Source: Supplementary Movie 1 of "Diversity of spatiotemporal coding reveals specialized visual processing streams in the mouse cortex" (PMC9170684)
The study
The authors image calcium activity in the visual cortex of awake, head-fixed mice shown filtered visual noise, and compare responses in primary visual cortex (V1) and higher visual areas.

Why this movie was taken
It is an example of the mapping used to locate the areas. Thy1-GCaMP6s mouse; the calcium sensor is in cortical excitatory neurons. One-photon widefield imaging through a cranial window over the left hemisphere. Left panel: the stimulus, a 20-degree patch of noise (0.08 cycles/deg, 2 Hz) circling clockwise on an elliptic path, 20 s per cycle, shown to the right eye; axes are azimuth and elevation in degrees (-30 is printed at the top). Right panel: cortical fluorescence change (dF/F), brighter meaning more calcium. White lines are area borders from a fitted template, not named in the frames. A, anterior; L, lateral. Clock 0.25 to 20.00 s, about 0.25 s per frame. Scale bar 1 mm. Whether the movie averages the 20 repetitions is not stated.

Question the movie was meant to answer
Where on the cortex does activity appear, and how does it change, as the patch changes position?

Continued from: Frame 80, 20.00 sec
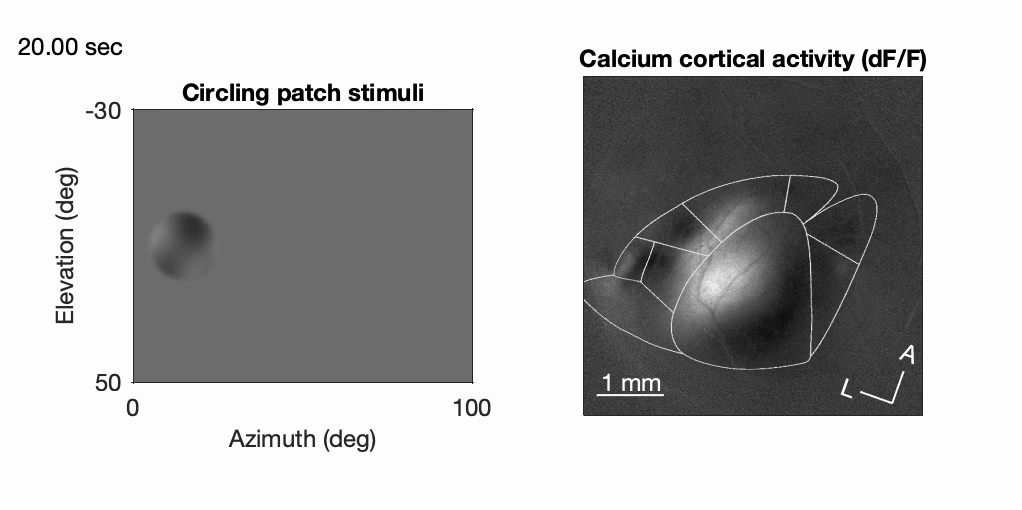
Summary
The mouse visual cortex holds ordered maps of the visual field, so a small patch drives local groups of excitatory neurons, whose calcium brightens GCaMP6s. V1's active group circled smoothly with the patch. It began near the lateral border (0.25 s), shifted posteriorly as the patch rose (2.00 s), then medially as it moved temporally (3.50 to 7.25 s). It ran anteriorly along the medial border during the descent (9.25 to 11.50 s), crossed the anterior part laterally (16.50 s), and returned to its starting place by 20.00 s. Higher areas, whose names I inferred, made their own responses. Probable AL and LM separated into two foci (4.75 s). LM's focus then moved laterally while V1's moved medially, and met LI's at their border (7.25 s). Activity continued into LI (14.00 s), while AL's focus moved round to the LI border (16.50 s). AM and PM joined faintly (6.00 to 9.25 s), and RL rejoined in the lower field (16.50 s). LM thus ran opposite to V1, and AL and LI ran with it, as mirror-image neighbours should. Overlapping receptive fields, sensor decay and pooled neuropil probably made the travel look continuous.

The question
The movie answers this clearly for V1 and partly for the higher areas. In V1, nasal positions activate lateral cortex (0.25 s), upper positions posterior cortex (4.75 s), temporal positions medial cortex (9.25 s) and lower positions anterior cortex (16.50 s). Around V1 the maps reverse: activity meets V1's lateral border for nasal positions, and LM and LI meet at their border for temporal ones. RL responds at nasal and lower positions, and AM and PM weakly at temporal ones. The medial maps remain incomplete because their signals are weak and partly shared with surrounding cortex, and the patch never visits the ellipse's interior. One direction of travel leaves some sensor lag mixed with map position, probably about 5 degrees if reported Thy1-GCaMP6s half-decays apply (PMC4177405). The last frame leads into the first without a jump, so the cycle may be an average, and its closing is not independent evidence.

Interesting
1. V1's below-baseline trough stays across the map from the active group (9.25, 16.50 s), and its depth barely changes while the peak varies more than twofold. Each point is scaled to its own mean over the 20 s, so such a trough must appear without any suppression. I am confident of the baseline; whether suppression or blood flow adds to the trough cannot be told. A blank-screen baseline, haemodynamic correction and electrophysiology would separate these.

2. Probable LM's and LI's foci converge on their shared border as the patch moves temporally (7.25 s), and the focus then passes into LI (14.00 s). This suggests a second map reversal at a shared temporal representation, in line with the opposite field signs reported for the two areas (PMC5218535). I am fairly confident, though the areas are small and the borders are template-fitted. Reversed circling, slow bars in both directions and two-photon receptive-field mapping would test it.

3. V1's peak response is about one and a half times as strong for nasal positions (20.00 s) as for far-temporal ones (9.25 s), and it is weakest and smallest for lower temporal ones (14.00 s). More cortex serves the nasal field in other mouse work (PMC8242089), but eye position, screen geometry or optical differences across the window could contribute. I am sure of the difference and unsure of the cause. Flashed patches of equal retinal size and contrast, with eye tracking and cellular imaging, would measure magnification and response strength separately.

